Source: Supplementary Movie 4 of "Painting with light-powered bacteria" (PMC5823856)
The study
The authors use smooth-swimming E. coli carrying proteorhodopsin, a proton pump driven by green light. Once oxygen in the sealed chamber is used up, swimming depends on green light. They project patterns of green light onto the cells with a digital mirror device and study how cell density and speed respond.

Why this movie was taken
To follow one sample while the projected light is changed. The mask is a negative smiley face (dark features on a bright background); during the movie its mouth is flipped, and later the whole field is lit uniformly. The strain is probably AD10 (unc, i.e. ATP synthase, cluster and cheY deleted), but this is not stated for this movie. Single-panel phase-contrast time-lapse (10x objective) of a 20 µm-deep chamber, imaged with red light that does not activate the pump. There is no fluorescent marker: cells look dark, often with a lighter halo, and local intensity variance is the authors' measure of cell density. Frame interval and scale are not given for this movie (1.4 µm per pixel is stated for Movie 1).

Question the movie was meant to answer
How does the distribution of cells respond, if at all, when the projected light pattern is changed?

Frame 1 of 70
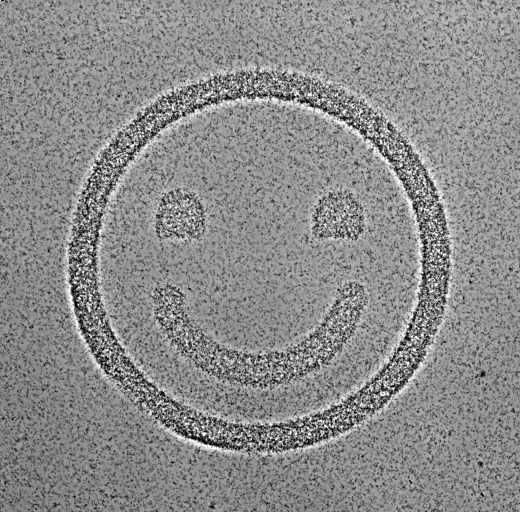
The system is a dense suspension of E. coli whose flagellar motors run on the proton motive force (PMF). With oxygen used up, respiration cannot sustain that force, so proteorhodopsin supplies it by pumping protons out under green light. If this is the strain without ATP synthase, the PMF cannot be topped up by ATP hydrolysis, nor can protons leak back through the enzyme, so swimming should follow light closely. Without CheY, motors do not switch and cells swim smoothly, with no chemotactic steering. Lit cells should therefore wander until they cross into darkness, lose PMF and stop, making each dark feature a trap.

That trapping is already well advanced: cells are packed in the unlit outline, eyes and mouth, as the strong, grainy contrast shows, while the lit areas hold only scattered cells. The outline looks more crowded than the eyes and mouth, probably because it collects swimmers from both the large outer reservoir and the face, whereas the inner features share only the enclosed population. The sharp borders suggest cells stop soon after entering, though the bright rims are partly phase halo.

One frame cannot show motion. The coming mask changes test whether stopped cells remain viable and can be re-energised, released and trapped elsewhere.

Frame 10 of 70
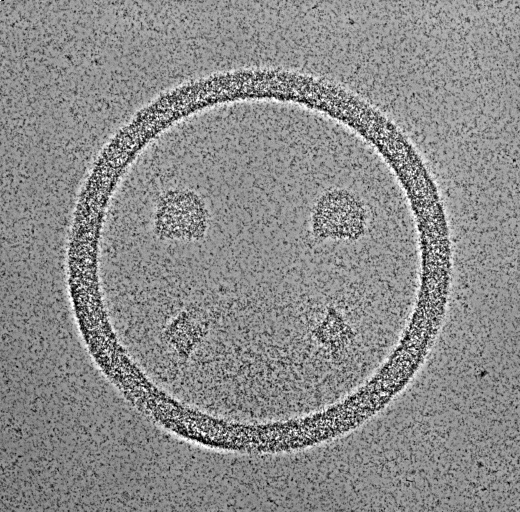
The cells held in the smile have regained motility and are swimming away. The mask's mouth must have flipped, putting most of the old mouth in green light, so proteorhodopsin there has probably restored the PMF and restarted the flagellar motors. The fine grain of the old mouth stopped repeating from frame to frame before the band visibly thinned, as expected if cells start moving in place and then leave. The packed band then loosened along its length and spread into a diffuse cloud on both sides, as expected for smooth swimmers leaving in random directions; about half of its excess has gone. This answers the viability question: most of the trapped cells were paused, not dead or stuck.

Two diamond-shaped patches stay crowded, almost certainly where the old and new mouths cross and cells have remained dark. With the unchanged eyes and outline they serve as internal controls: passive diffusion or flow would have blurred them too.

A first faint trace of the frown's crown is just appearing, mainly along the side facing the cloud, where released swimmers would arrive. Emptying can begin everywhere at once when motors restart, whereas filling must wait for swimmers to wander in, so it lags. Without a frame interval, neither rate can be given.

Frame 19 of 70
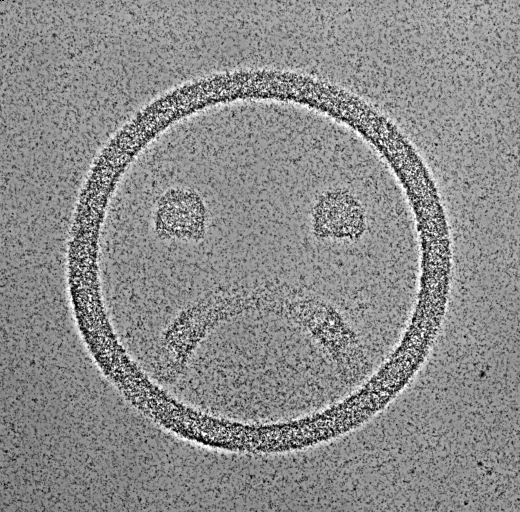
Swimming cells are now building the frown, one capture at a time. The arch was barely traceable soon after the previous frame, then became a continuous band that grew denser as the cloud left by the old smile thinned. This fits redistribution of the released cells, though other swimmers in the face probably contribute. Cells need no attraction to darkness: those that wander in probably lose PMF and stop, while those in light keep moving.

The diamonds have merged into the arms of the frown, supporting the idea that they were the always-dark overlaps, with a head start in trapped cells. The crown and lower tips remain sparser, having begun without such a store. The arch's inner edge, facing the cloud, is sharper than its outer edge, suggesting that many cells arrive from that side and stop within a short distance.

Filling does lag emptying, as predicted, and is unfinished: the frown is still much weaker than the outline. The eyes and outline hold steady, so release remains confined to newly lit cells.

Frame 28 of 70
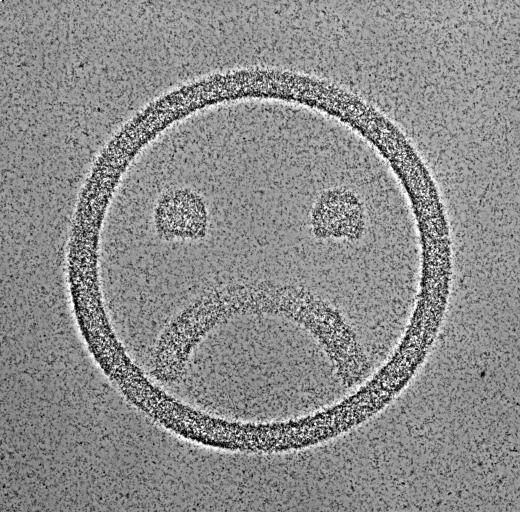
Swimming cells have now drawn the frown to its full extent: its lower tips, barely marked before, extend almost to the outline, and its crown has thickened into a continuous band. The clearest gains came early, with slower strengthening later. The jump between frames 20 and 21 partly reflects a longer pause in the recording, but a similar pause later adds little, so the slowing is real. It would be expected as the extra swimmers released from the smile are used up: over nine-tenths of the old mouth's excess has now gone, and the area enclosed by the arch looks more evenly and thinly populated.

The arms remain densest, so cells arrested before the flip appear to have stayed put while new captures filled in around them. Retention matters as much as arrival here: without light, a cell probably cannot rebuild enough PMF to swim out, leaving only slow Brownian motion. The frown is still sparser than the outline, consistent with a limited supply of cells inside the face.

The crown is still filled more heavily along its inner side, with roughly 1.4 times the grain of its outer side. This lopsided filling supports arrival mainly from the enclosed cloud, with cells stopping soon after they cross the border.

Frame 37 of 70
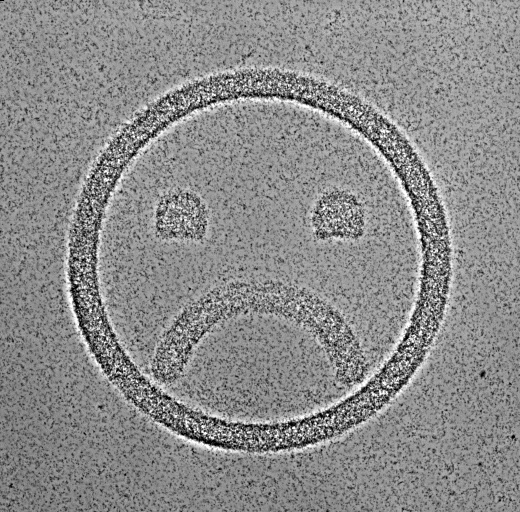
The captured population is now consolidating rather than redistributing. Cells keep accumulating slowly in the least-filled parts of the frown: its lower tips, ragged before, gradually become blunt, well-defined ends, and its crown comes closer to the arms in density. The crown's outer side has also almost caught up with its inner side. With the arms' head start fading, the arch is increasingly shaped by the present mask rather than by where cells were trapped before the flip or from which side they arrived.

The outline and eyes show little change, and no trace of the smile returns. Scattered cells nevertheless persist in the lit face. About a third of their grain repeats from one frame to the next, against three-quarters in the dark eyes, so the lit population is a mixture: many cells swim, but a substantial share barely moves. These slow cells are probably non-motile and never reach a trap; up to a fifth of cells were non-motile in later work with AD10 (PMC6534614). For the moving share, capture may be nearly balanced by escape, if stray light or residual PMF leaves dark cells slow rather than fully stopped; in run-and-tumble theory, density scales inversely with local speed.

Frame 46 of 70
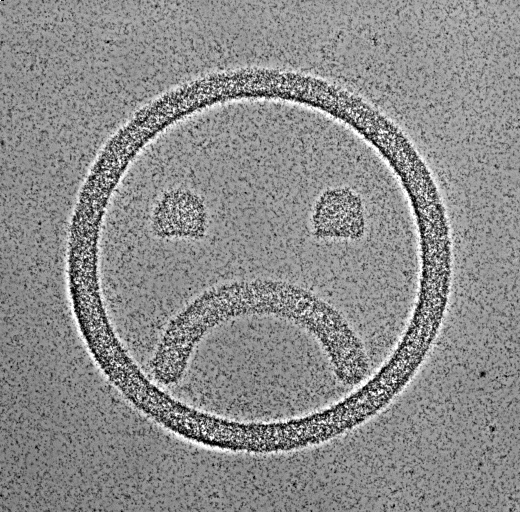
Cells are still accumulating in the traps, so the suspension has not quite reached a steady state. The frown's newly darkened parts gain about a fifth in grain and its tips about a quarter; the crown nearly matches the arms, so the head start of the always-dark overlaps is almost gone. Most of the gain falls across two longer pauses in the recording, after frames 40 and 45, so the frames between them make the pattern look more settled than it is. The eyes and outline also creep upward while the reservoir outside thins slightly, as expected if the outline goes on collecting swimmers from it. Such slow supply is plausible: in related work, cells far from a light border took well over 30 minutes to reach a steady distribution (PMC6534614).

The borders stay sharp, which is informative because Brownian motion alone should slowly blur a packed band of stopped cells. Probably, cells that drift across the edge into green light regain PMF and swim off, while other swimmers enter and stop, so the edge is continually renewed. Paused cells diffusing too little to notice could look the same.

A few dense specks keep their positions in the lit areas; these may be stuck cells or clumps. They are not the only slow objects, since about a third of the whole lit grain repeats between adjacent frames, so non-motile cells probably make up much of the lit background.

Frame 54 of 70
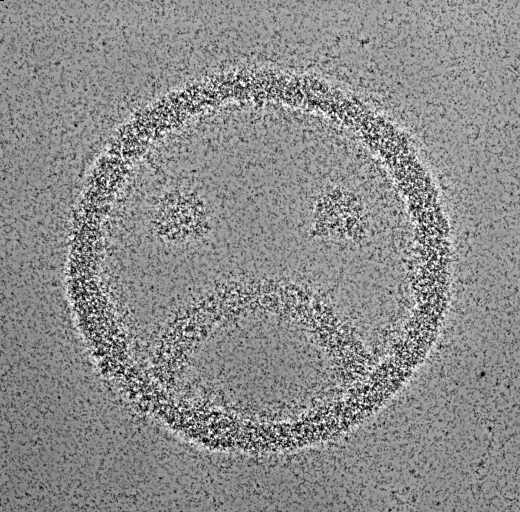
The cells held in the eyes, outline and frown have all begun to swim out together, which almost certainly marks the switch to uniform green light. The pattern held steady until frame 52. At frame 53 the fine grain of every trap changed at once although the shapes had barely loosened, while the lit areas went on as before; by frame 54 the borders break up. This order fits motors restarting first and cells leaving next. With no dark regions left, proteorhodopsin has probably restored the PMF in every trapped cell, and nothing re-arrests the swimmers.

The eyes and outline, which stayed intact through the mouth flip, now lose their crisp borders and spill cells into the face. Many of their cells therefore stayed viable, and the sharp edges depended on the light pattern rather than on adhesion or jamming. The spreading frown tips already merge with the outline.

The eyes and frown lose their outlines most visibly, probably because they are small, but they have not yet measurably emptied; the outline is only starting to thin. A dark speck outside the face has not moved, as expected of stuck cells or debris. Almost none of the old grain survives in the former traps, so most of their cells seem to be moving.

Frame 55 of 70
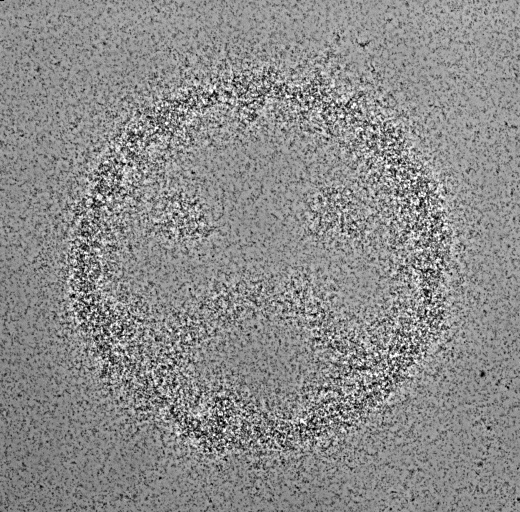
The re-energised cells are now carrying the whole pattern apart, and the outline is clearly loosening too. In a single frame interval it has spread both into the face and into the outer reservoir, losing its crisp rims. The eyes have become ragged clouds, the frown's crown has thinned and broken, and its arms have blended into the outline. Borders that stayed sharp for many frames under the patterned light cannot have blurred this fast by Brownian motion, so swimming is the likely driver. Dark specks in the face and outside it keep their positions, so the sample itself has not shifted.

The spreading is uneven: the outline develops lobes and gaps, notably near the frown's lower tips. Independent random swimmers should mainly smooth a band, so densely packed cells may be stirring the fluid and moving one another collectively, as known in other bacterial suspensions. Uneven recovery of speed is another possibility.

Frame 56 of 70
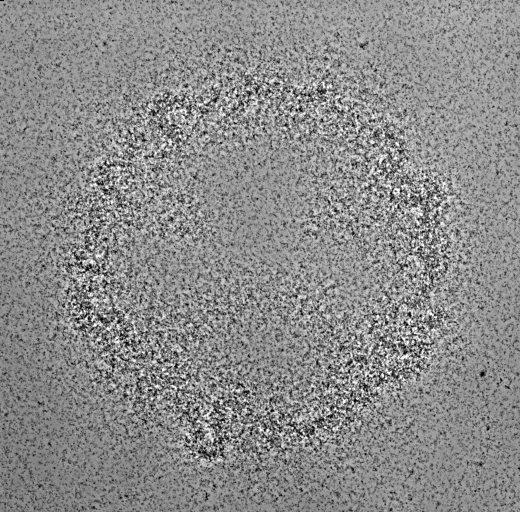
The re-energised cells have now erased most of the face's finer memory: the frown is reduced to a faint haze, and the eyes are diffuse clouds merging with the loosened outline. Had many captured cells been non-motile, crisp remnants of these features should remain; none do, so most were probably paused swimmers, although active neighbours could also have carried some passive cells along. A dark speck beside the former frown keeps its position, so the sample has not moved, though a stuck speck says nothing about flow in the fluid.

The outline outlasts the inner features, probably because it stored more cells, and because a long band dilutes mainly across its width whereas a compact eye spreads in all directions. It is broader and sparser, as cells spread into the face and the reservoir.

Its lobes and gaps persist, and the lower lobe now projects farther outward. Simple diffusion should smooth such irregularities, so this favours collective stirring, but uneven speed recovery remains possible.

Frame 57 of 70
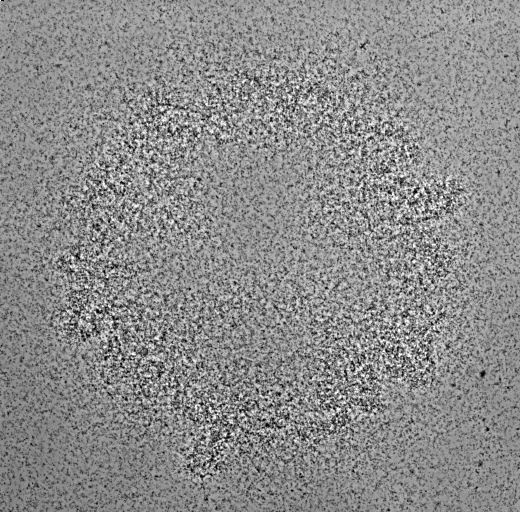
The re-energised cells are still spreading, but parts of the outline are moving out as coherent masses rather than dissolving cell by cell. The tongue at the bottom of the face has lengthened into the reservoir, by now reaching roughly two-thirds of the outline's width beyond its old edge. A second projects from the upper flank on the other side, and blunter lobes separated by notches have grown lower on both sides. Independent swimmers should smooth these bulges, and slowly recovering cells would stay behind rather than advance, so collective flow now looks more likely than uneven speed recovery. Lobes growing in several directions also argue against a single bulk current. Dense suspensions of pusher swimmers such as E. coli are known to generate such flows; a related study saw collective motion above about 1.4% cell volume (PMC6534614). Neither the density nor the flow is resolved here.

Meanwhile the outline is broader and less dense, the eyes have nearly lost their identity within it, and the frown is lost in a diffuse haze. The centre between the eyes is still the sparsest part of the face, so mixing is incomplete.

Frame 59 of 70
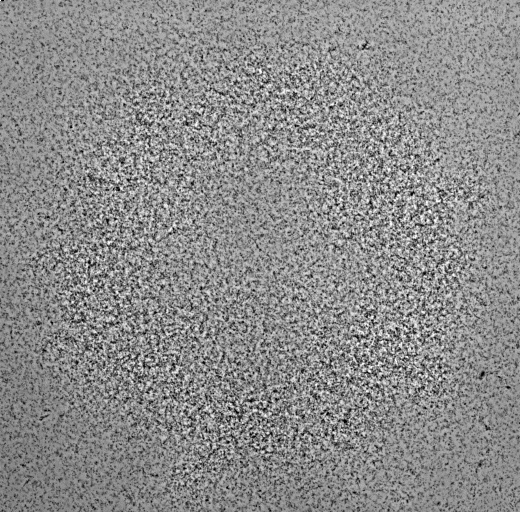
The released cells are passing from lobed outflow toward general mixing, though the lobes have not yet gone. The two tongues keep advancing into the reservoir, but they thin and lose their outlines as they go. The edge of the outline grew more uneven until frame 58 and has since stopped roughening; it is still ragged, but the density contrast between lobes and notches is beginning to fall, leaving a broad, softer-edged ring. This is what I would expect if collective stirring weakens as it dilutes the dense bands that probably drove it, leaving random swimming to smooth the irregularities. The lobes are therefore no longer a growing instability, although the flow itself is still not resolved.

The eyes can no longer be told from the ring, and the last trace of the frown has blended into the haze of the lower face. Cells also keep entering the sparse centre between the eyes, which narrows but remains the emptiest part of the face. Memory of the old light pattern now survives mainly as this coarse ring, as expected when random motion erases fine features first: cells must travel farther to even out larger ones.

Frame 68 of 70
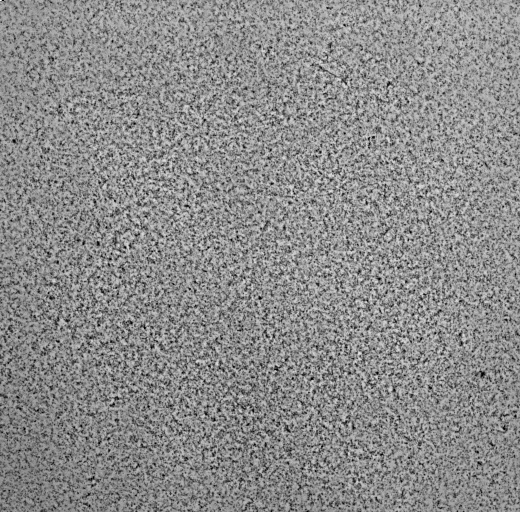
The swimming cells have now erased every recognisable feature of the face, leaving only a broad excess where it stood. The ring is still present at frame 60 and gone at frame 61, when cells have filled the sparse centre and the reservoir is visibly more populated. That step spans a longer pause in the recording, so its abruptness says nothing about speed. The remaining face-sized excess then flattens only slowly. It is more than uneven imaging, because the reservoir looked even from the face out to the corners while the pattern was held, whereas the centre now has about twice the grain of the corners. The widest feature is lasting longest, as expected when cells must swim across the whole field to remove it. The tongues and notches did not return, consistent with collective stirring fading once the dense bands diluted.

This is the outcome expected if uniform light gives all cells a similar PMF and speed, leaving no place where they slow and accumulate. No crisp remnant of the outline, eyes or mouth survives, so most captured cells were probably reversibly paused, although swimmers could have dispersed some non-motile ones. The dark speck beyond the lower face stays put, but the one above the face has left its position, so not all specks were firmly stuck.

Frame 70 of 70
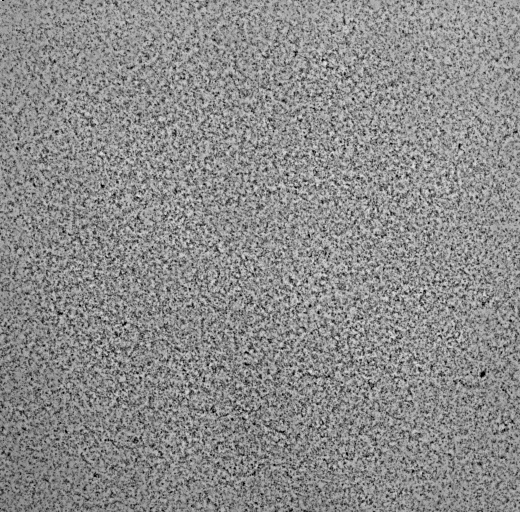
The cells show no further clear redistribution in these last frames, which follow each other too closely to prove a steady state. The fine grain is almost wholly replaced from frame to frame: about a tenth of it repeats, against three-quarters in the dark eyes and a third in the lit face while the pattern was held. Most cells are therefore changing places by swimming rather than Brownian motion. The dark speck beyond the lower face stays fixed, so this is not the sample shifting. The broad central excess is still present and, if anything, fading slightly; it is most likely the last, slowest memory of the face.

Across the movie, then, cells redistributed after each change of light: the smile emptied, the frown filled more slowly, and uniform light dispersed everything. This fits reversible, light-powered motility, with cells accumulating where they lose PMF and slow. The pattern was maintained by the light rather than by attachment between cells. Speed and PMF were not measured here, so that mechanism remains inferred.

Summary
These *E. coli* power their flagellar motors with a proton motive force (PMF) that, without oxygen, depends on proteorhodopsin and green light. Cells should swim in lit areas and slow or stop in the dark, so dark features collect them. No frame interval is given, and the spacing is uneven: longer pauses follow every fifth frame from frame 20, except frames 50 and 55. Times are therefore frame numbers only. At frame 1 cells were already packed in the outline, eyes and smile. By frame 10 the smile had lost about half its excess after the mouth flip, except where old and new mouths crossed, and the frown's crown was just appearing. The frown filled first on the side facing the released cells, reached its full extent by about frame 28, and was still strengthening at frame 46. At frame 53 cells in every trap began moving at once, almost certainly under uniform light, and from frame 54 all features broke up. The frown and eyes blurred away by frames 56–59, while the outline sent out lobes and became a soft ring. By frames 68–70 only a broad central excess remained. Light therefore probably maintained the pattern through reversible changes in motility.

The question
Cells redistribute to match each new light pattern. Newly lit regions empty, newly dark regions fill more slowly, and unchanged dark features stay populated (frames 1, 10, 19, 28 and 46). Uniform light dissolves the whole pattern (frames 53–59) and leaves a featureless suspension (frames 68–70). The movie answers clearly that the distribution responds and that trapping is reversible. Fine grain repeats between adjacent frames in the dark traps but hardly at all after release, which supports paused cells restarting. It answers only partly how: rates cannot be given with unknown, uneven intervals, switch times are inferred from the cells, and neither speed nor PMF was measured. Phase texture tracks density only approximately, but the central excess at frame 70 is mostly real, because the reservoir looked even before release.

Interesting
First, the dispersing outline grew tongues and notches (frames 55–59, roughening until 58), whereas independent swimmers should smooth a band. Dense cells may stir the fluid collectively, as seen in related E. coli suspensions above about 1.4% cell volume (PMC6534614); I am moderately confident. Tracer beads, fast imaging and a series of starting densities would test this.

Second, the outline stayed denser than the enclosed features, and the frown filled from its cloud-facing side before evening out (frames 10–37). Capture may be limited by the swimmers available on each side of a border; I am moderately confident. Closed and gapped outlines, or faces of different size with identical eyes, would test it.

Third, scattered cells persisted in lit areas while trap borders stayed sharp (frames 28–46). About a third of the lit grain repeated between adjacent frames, against a tenth after release, so non-motile cells are probably concentrated in what the traps leave behind; I am moderately confident. Stirring by released swimmers could also scatter passive cells and lower the later figure. Capture balanced by escape may still explain the moving share. Tracking single cells at borders, with differential dynamic microscopy to measure the motile fraction and speed in lit and dark areas, would separate them.

